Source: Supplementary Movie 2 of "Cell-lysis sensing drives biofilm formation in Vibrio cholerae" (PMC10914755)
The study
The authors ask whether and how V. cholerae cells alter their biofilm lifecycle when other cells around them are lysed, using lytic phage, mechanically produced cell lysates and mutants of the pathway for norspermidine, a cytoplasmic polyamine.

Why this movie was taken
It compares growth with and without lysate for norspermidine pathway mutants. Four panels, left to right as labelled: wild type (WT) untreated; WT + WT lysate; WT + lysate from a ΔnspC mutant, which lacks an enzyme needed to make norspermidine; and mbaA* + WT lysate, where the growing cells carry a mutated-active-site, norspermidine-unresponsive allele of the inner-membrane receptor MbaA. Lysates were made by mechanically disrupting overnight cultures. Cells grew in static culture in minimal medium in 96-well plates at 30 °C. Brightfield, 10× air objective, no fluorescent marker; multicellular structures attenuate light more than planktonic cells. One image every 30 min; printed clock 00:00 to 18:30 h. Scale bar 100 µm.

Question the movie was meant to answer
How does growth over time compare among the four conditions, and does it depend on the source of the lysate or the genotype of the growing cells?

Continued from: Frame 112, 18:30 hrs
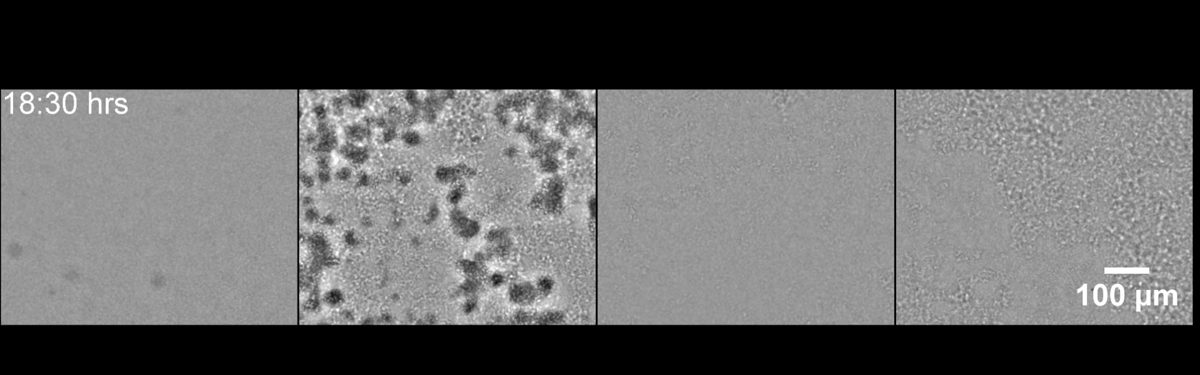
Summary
*Vibrio cholerae* switches between free-swimming life and matrix-bound biofilm. In other work, norspermidine carried by NspS shifts MbaA toward making cyclic di-GMP, which promotes matrix production and suppresses dispersal [PMC8079147]; lysis could release this normally cytoplasmic polyamine to surviving cells.

All four fields start bare at 00:00. Wild-type cells given WT lysate aggregate from about 03:30. Until about 05:30 most newly covered area comes from whole clumps arriving and sticking; from 06:30 most comes from growth at the margins of settled biomass. Covered area levels off near 37% of the field by 08:30–09:00. Thin connections and small clumps then erode, mostly before 14:00, but dense aggregates over roughly a quarter of the field remain at 18:30.

mbaA* cells with WT lysate make smaller clumps from about 04:00–04:30 that stop expanding near 06:30, and wild-type cells with ΔnspC lysate make only a few from about 06:00; both sets fade by about 12:30. Untreated wild-type cells form three early microcolonies, then many small clusters that begin as specks around 07:00–08:00. These peak around 10:30–11:30, shrink and pale, leaving faint traces at 18:30, probably through gradual dispersal, with changing turbidity contributing.

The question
Biofilm accumulation depends on both lysate source and the growing cells' genotype. At 06:00 and 08:00, WT lysate on wild-type cells gives by far the most biomass; ΔnspC lysate or mbaA* greatly reduces it. At 12:30 and 18:30 only wild-type cells with WT lysate retain dense aggregates over much of the field. Untreated cells lag early but overtake both disrupted conditions at about 09:00–09:30.

The movie answers clearly for visible biofilm in these fields, but only partly for growth and mechanism. Planktonic cells, matrix and cyclic di-GMP are not measured, replicates are not shown, and untreated mbaA* and norspermidine add-back are missing. A weak mutant baseline is an unlikely explanation: in earlier work an MbaA active-site mutant behaved like an *mbaA* deletion, which reached wild-type peak biomass, although added norspermidine then lowered the active-site mutant's biomass [PMC8079147]. Norspermidine acting through MbaA is the simplest explanation, not directly demonstrated.

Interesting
1. mbaA* and ΔnspC-lysate clumps appear and fade before the main untreated wave. Lysate nutrients may speed the whole lifecycle when norspermidine sensing is absent, bringing earlier starvation and quorum-sensing-driven dispersal. In a companion movie, lysates of *A. fischeri*, *P. aeruginosa* or *E. coli* likewise give a finely grained field by 06:30 and less visible biofilm than no lysate at all. Confidence is moderate for the timing, low for the cause. Test with optical density, quorum-sensing reporters and nutrient-matched medium.

2. Wild-type cells with WT lysate gain pieces tens of micrometres long within half an hour, especially before 06:00. Capture of suspended clumps, perhaps bridged by lysate DNA or debris, may seed a biofilm that matrix-dependent growth then fills in. The smaller clumps in mbaA* and with ΔnspC lysate need another trigger; released peptidoglycan, which induces *V. cholerae* biofilms in other work [PMC11726461], is one candidate. Confidence in capture is fairly high; confidence in bridging or peptidoglycan is low. Test with mixed differently labelled cells, faster imaging, DNase, matrix mutants, purified peptidoglycan, and lysate without live cells.

3. Grainy material appears late in all three lysate wells; in mbaA* its grains first rearrange between time points, then cohere into a sharper-edged sheet that creeps 5–10 µm per half hour. It may be a surface film or a loose mat that needs neither lysate norspermidine nor responsive MbaA. Dense *V. cholerae* can also aggregate in liquid without matrix polysaccharide [PMC6351105], and in a companion phage movie a ΔvpsL mutant, which cannot make that polysaccharide, forms a similar grainy carpet. Confidence in a mobile, non-anchored material is fairly high; confidence in its nature is low, since settled cells or debris could look similar. Test with z-stacks through the air–liquid interface, viability stains, and matrix and quorum-sensing mutants.

